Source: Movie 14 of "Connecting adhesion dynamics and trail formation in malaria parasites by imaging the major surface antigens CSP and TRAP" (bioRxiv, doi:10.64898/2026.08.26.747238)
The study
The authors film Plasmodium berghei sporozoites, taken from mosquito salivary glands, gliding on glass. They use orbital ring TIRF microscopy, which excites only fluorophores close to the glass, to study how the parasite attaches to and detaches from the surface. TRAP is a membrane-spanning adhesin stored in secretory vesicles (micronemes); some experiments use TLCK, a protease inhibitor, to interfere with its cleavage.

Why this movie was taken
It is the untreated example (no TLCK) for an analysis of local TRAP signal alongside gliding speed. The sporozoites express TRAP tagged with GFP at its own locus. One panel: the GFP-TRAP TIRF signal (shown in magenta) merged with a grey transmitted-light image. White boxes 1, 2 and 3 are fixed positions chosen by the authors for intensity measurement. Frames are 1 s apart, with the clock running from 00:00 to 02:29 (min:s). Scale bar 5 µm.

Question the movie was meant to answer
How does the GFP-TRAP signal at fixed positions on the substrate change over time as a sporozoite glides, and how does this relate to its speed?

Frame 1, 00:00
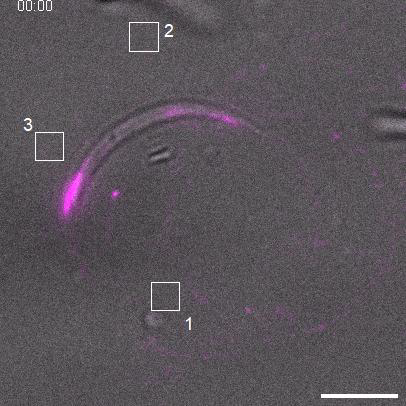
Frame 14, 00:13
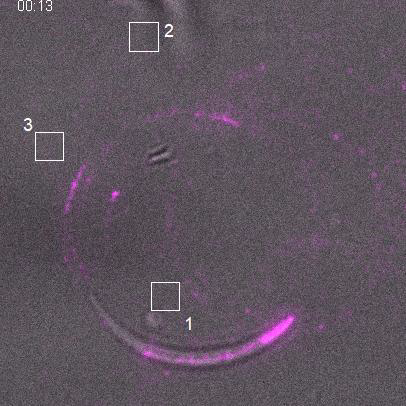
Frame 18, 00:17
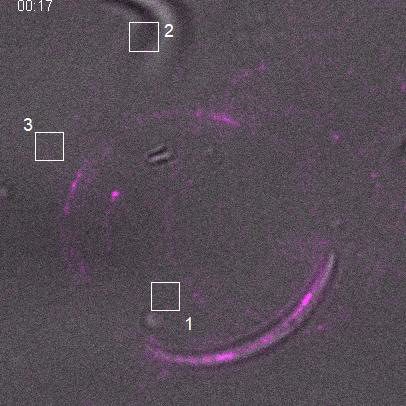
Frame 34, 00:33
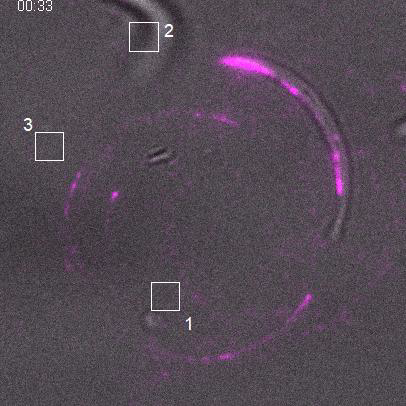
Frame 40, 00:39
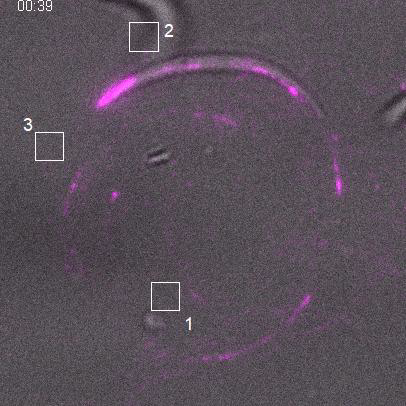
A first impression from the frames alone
A TRAP cluster keeps a fixed body position and passes over glass-bound anchors without merging. Seen: where it can be followed, the spot keeps a near-constant distance from the apex. It overlaps anchors and briefly brightens them, then emerges ahead of them (00:17, 00:48-00:52, box 1 at 01:14-01:16, box 3 at 01:53-01:56, 02:12-02:13). Established knowledge: surface adhesin coupled to actomyosin should be driven rearward relative to the cell, so a cluster that stays put on the body is not behaving like engaged surface TRAP. Inference: it may be a posterior vesicle store near the membrane, or TRAP tied to the inner pellicle. It also puts false second peaks into fixed-box intensity traces, which matters for the authors' analysis.

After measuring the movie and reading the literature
A TRAP spot rides inside the gliding parasite
In one filmed malaria parasite, a second patch of the adhesion protein TRAP stays at a fixed place behind the front and briefly brightens glass-bound TRAP spots as it passes over them, which the source paper already reports, attributes to an internal store (possibly the ER) and marks on its own intensity curve.

What could not be tested comes first. These movies have no organelle marker, surface-only label or photobleaching of the spot, so where this TRAP sits in the cell is inferred. The measurements below are from one cell.

As the sporozoite circles, most TRAP clusters behind its bright front stay fixed to the glass while the cell moves over them. One does not. I fitted an arc to the body in every frame and plotted GFP-TRAP by distance behind the apex. Anchors appear as oblique lines running to the rear; a separate band stays near 10.5 µm. A narrow window there holds a local peak in 71 of 102 usable frames, against 19-36 of 102 at other body positions. The peak lies at 10.26-10.39 µm in 5 of 7 segments of the movie. It is weak in frames 23-34 and absent in frames 86-95, so the spot is intermittent. It fades with the rest of the cell when the parasite lifts off and returns at the same place.

The spot brightens anchors while it lies over them. In 3 of 3 boxes the secondary peak came when the box was 9.3-11.5 µm behind the apex. Sums before, during and after were 180/291/161, 252/316/229 and 211/296/196, so no box kept a gain. This fits simple optical addition; a small exchange hidden by decay is not excluded. Two crossings in the first reader's list (00:17 and 02:12-02:13) stayed unclear on a close look.

An internal pool is the likeliest reading. Wild-type sporozoites carry little TRAP on their surface, and a microneme membrane protein has been seen at both ends of the cell, so ER and posterior vesicles are both open. The first reader's pellicle-tether idea has no positive support.

None of this is new. The paper says a smaller posterior signal, 'potentially deriving from the ER', is fixed with respect to the moving sporozoite. It plots that signal in Fig. 4F and draws it in 4C, plots the second peaks from this movie in Fig. 6A, and labels the second hump 'ER' in S6A.

A posterior patch was seen in 1 of 4 other independent movies, Movie 8, and was not evident in Movies 9, 13 and 15. This suits the paper's word 'occasional'. Movie 6 is the same recording.

A minor point remains. The hump lies inside the plateau used for the loss of signal at deposition; leaving it out lowers that loss by 2-5 points here, well within the spread of Fig. 5H.

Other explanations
1. Surface TRAP tied to the inner pellicle or not engaged by the motor. It would also hold a fixed position. No support beyond that; published wild-type surface TRAP is a 'faint dusting'. About 8%; untested here.
2. Not a separate pool: a body region pressed closer to the glass lights up diffuse TRAP. For: the band fades in 2 of 7 segments. Against: compact when isolated in frames 68-73. About 12%; it may also contribute to the main explanation. A volume (non-TIRF) GFP image would decide and is not available.
3. Successive anchors mistaken for one spot. Excluded as the sole cause: anchors are oblique in the same kymograph, and matched windows elsewhere give half the hits or fewer.
4. Real transfer of TRAP from spot to anchor. No net gain in 3 of 3 boxes. Values after crossing are slightly lower than before (161 vs 180, 229 vs 252, 196 vs 211), as bleaching or decay would give, so a small gain or loss cannot be excluded.

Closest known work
Nearest: source preprint 10.64898/2026.08.26.747238 (opened). Same: fixed posterior signal, internal (ER) reading, its passage marked on an intensity curve. Left over here: position numbers for this one cell and the before/after check in three boxes.

PMC4948853, Kehrer 2016 (opened, passages): PAT::GFP, a microneme membrane protein, lies at apical and posterior ends of salivary gland sporozoites, 'reminiscent of micronemes'; surface GFP-TRAP is faint and speckled. Makes posterior vesicles a fair rival to ER. No fixed TIRF spot crossing anchors in the passages read.

PMC3406075, Ejigiri 2012 (opened, passages): wild-type surface TRAP is a 'faint dusting'; cleavage mutants accumulate it. Fits an internal origin for a bright fixed patch, but does not describe this patch.

PMC12583564 (search abstract only, not opened): TRAP adhesion sites in CSP repeat mutants.

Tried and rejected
Succession of anchors: rejected as sole cause. Matched windows elsewhere on the body: 19-36 of 102 hits against 71 of 102. Retained gain after crossing: 0 of 3 boxes. Movie 6 as a repeat: rejected, same recording. Extra peaks as an artefact unnoticed by the authors: rejected, Fig. S6A labels the hump 'ER'. Close look at 00:17 and 02:12-02:13: inconclusive. A constant-visibility version of the claim: rejected, weak or absent in 2 of 7 segments.

